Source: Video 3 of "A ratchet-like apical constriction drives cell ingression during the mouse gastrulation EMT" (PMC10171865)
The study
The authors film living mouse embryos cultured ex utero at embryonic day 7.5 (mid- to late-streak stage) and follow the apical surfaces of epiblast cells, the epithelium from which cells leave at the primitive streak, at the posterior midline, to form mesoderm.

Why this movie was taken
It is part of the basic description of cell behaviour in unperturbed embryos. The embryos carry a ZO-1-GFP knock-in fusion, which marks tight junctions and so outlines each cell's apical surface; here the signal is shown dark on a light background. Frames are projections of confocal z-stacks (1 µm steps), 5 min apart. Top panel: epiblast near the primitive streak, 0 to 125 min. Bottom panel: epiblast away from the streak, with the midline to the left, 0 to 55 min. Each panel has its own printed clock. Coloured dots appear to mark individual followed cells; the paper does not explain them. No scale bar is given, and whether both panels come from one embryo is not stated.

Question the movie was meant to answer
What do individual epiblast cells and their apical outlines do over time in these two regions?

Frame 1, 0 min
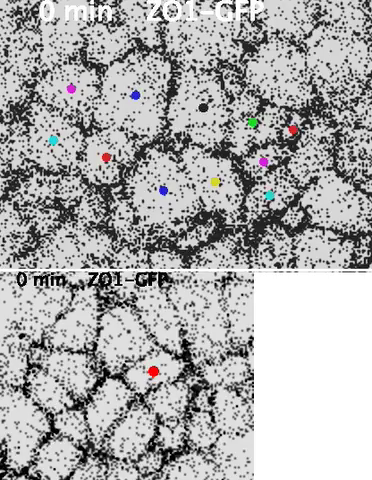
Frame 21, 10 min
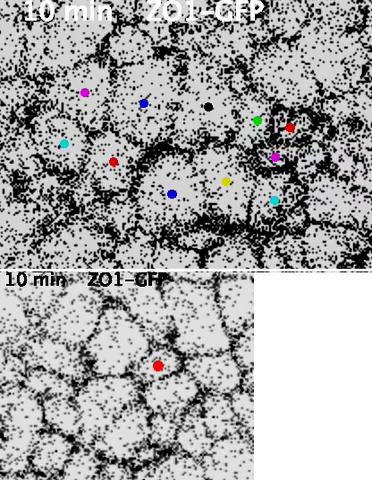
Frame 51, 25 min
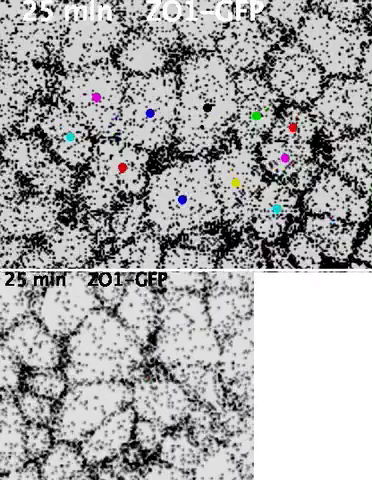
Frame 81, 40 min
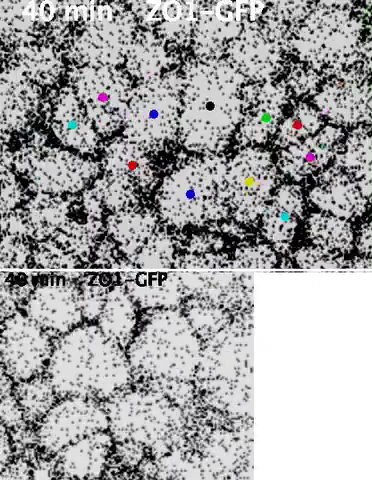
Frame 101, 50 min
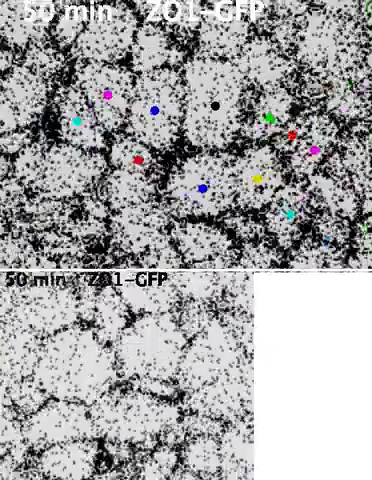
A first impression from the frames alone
The followed patch narrows along one axis and lengthens along the other, like convergent extension. The frames show more than a sideways drift, because distances between followed cells change. The far-flank cells advance toward the closing cell while the cells beside that site hardly move along this axis. The span from the upper far-flank cell to the cell that was tiny at the start shrinks to roughly 60% of its initial value. In the perpendicular direction, the cell beside the tall cell and the lowest small followed cell separate to more than twice their starting distance. The notes treat cells one by one and miss this deformation. Inference: directed neighbour exchange, a sink created by apical loss, or both could reshape the sheet. The apical pulses may then partly be cells being squeezed by tissue flow. A change in surface tilt could foreshorten one axis, but would not easily double the other.

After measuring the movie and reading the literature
Cell patch reshapes locally; tissue barely lengthens
Eleven followed cells at the edge of the mouse primitive streak become a narrower and taller patch over two hours, but in the surrounding tissue of this one embryo the tracked cells close in on the streak with only about 5% lengthening along it, so the patch's reshaping looks mostly local.

What could not be tested comes first: no second embryo, no z-stacks, and no split of strain into shape change, exchange, division and loss. The cause is open.

The reshaping itself is in the pixels. I tracked 11 of 11 dots over 26 time points. The far-flank magenta cell and the right red cell go from 225 to 153 px apart (0.68), and green and lower cyan separate from 75 to 186 px (2.48). A fit to all cells gives 0.73 along the flow and 1.30 across it. Narrowing survives leaving out any cell (0.66-0.79). Lengthening leans on two cells: 1.10 without green, 1.01 without green and lower cyan. It is late too: at 105 min the patch had narrowed to 0.74 with vertical stretch only 1.05.

The key test came from Video 2. The streak panel of Video 3 is a crop of it at the same clock times (correlation 0.91); four dots coincide from the start and travel together. There, the 35 of 108 tracked cells surviving at 120 min converge to 0.53 with a vertical stretch of 1.05 (95% 1.01-1.09). Local patches have a median of 1.01, and 2 of 35 reach 1.3. A flow estimate including unmarked cells gives -0.43 and +0.04. One cell above the patch and one below it stay 162-163 px apart, while green and lower cyan go from 45 to 111 px and the gap above green falls from 89 to 34 px. Two tracks near green end at 95 and 110 min, when it moves.

Some numbers lean the other way. The 1.05 excludes 1; close vertical pairs have a median of 1.10 (n=14) against 0.94 for horizontal ones (n=15); and all four flow windows at the group are positive, +0.05 to +0.10. A mild local extension is therefore real or at least not excluded. All Video 2 dots mark cells that later ingress, and projection may inflate the narrowing.

I read this as flow toward an ingression sink with local shuffling (about 70%). That ended tracks are ingressions, and that freed space lets the patch lengthen, is inference. That pulses are cells squeezed by flow is untested.

The paper already shows it. Figure 1-figure supplement 1C outlines this same group at four times as cell rearrangement, with the flow arrow, and the text cites it for convergence. In chick, direct convergence onto an ingressing streak (PMC4029171) and a sink opposing extension (PMC7511600) are described. Only a strain value for one embryo is added.

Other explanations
1. Oriented intercalation, true convergent extension (about 15% at tissue scale; a local share is likely). For: narrowing with near-constant patch area 0.95, neighbour change such as right red entering the lower row at 50-75 min, mild positive vertical strain at the group. Against: wider tissue 1.05 while horizontal is 0.53; narrowing precedes lengthening by over an hour; the one flanking pair keeps its distance. 
2. Choice of end pairs (very likely contributes to the headline number). For: close vertical pairs in Video 2 range 0.46-2.38 (5-95%, n=14), and two cells carry the extension. Against: narrowing does not depend on any one cell.
3. Tilt or curvature in the maximum projection (about 15% as a large part of the narrowing). Against as the whole story: both flanks move inward about a midline that hardly moves, and one pair stretches while the cells above and below stay 162-163 px apart. Not excludable without z data.
4. A misplaced authors' dot (under 10%). Green sits on a visible cell in a check and in the published panel; the start of right cyan is less certain.
5. Survivor choice in Video 2 (cannot be excluded): its dots mark only cells that later ingress. The flow estimate, which includes unmarked cells, agrees but tracks steps only moderately (correlation 0.77 and 0.61).
6. Pulses as cells squeezed by flow: untested.

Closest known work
PMC10171865 (source, opened): same cells outlined and called rearrangement with flow to the streak; no strain number seen. Nearest result. 
PMC4029171 (Voiculescu 2014, chick, opened passages): intercalation shapes the early streak; the established streak is a zone of massive ingression giving more direct convergence perpendicular to its axis. Same pattern; different species. 
PMC7511600 (avian review, opened passages): ingression makes a sink that pulls in cells and counteracts streak extension; chick. 
PMC3704669 (mouse light sheet, opened passages): nuclei and mesoderm migration; no epiblast strain in passages read. 
PMC9691481, PMC10699781, PMC7033729 (chick): abstracts only. Williams et al. 2012, cited by the source for mouse convergence, was not found or read. 
Left as new: only a strain number for one mouse embryo.

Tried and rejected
A multi-step patch tracker on the Video 3 top panel failed validation (errors to 81 px), so its field strain (-0.16 horizontal, -0.09 vertical) is not used. Step by step it recovered the dots' overall strain (0.72 and 1.49 against 0.74 and 1.52) with per-step correlations of only 0.57 and 0.46. The Video 2 flow estimate did better (0.77 and 0.61) and is used as support only. A first crop search gave no output and was rerun. My first draft said five dots coincide within 2 px; the output shows four, and is corrected here. Cell segmentation and strain decomposition were not attempted.

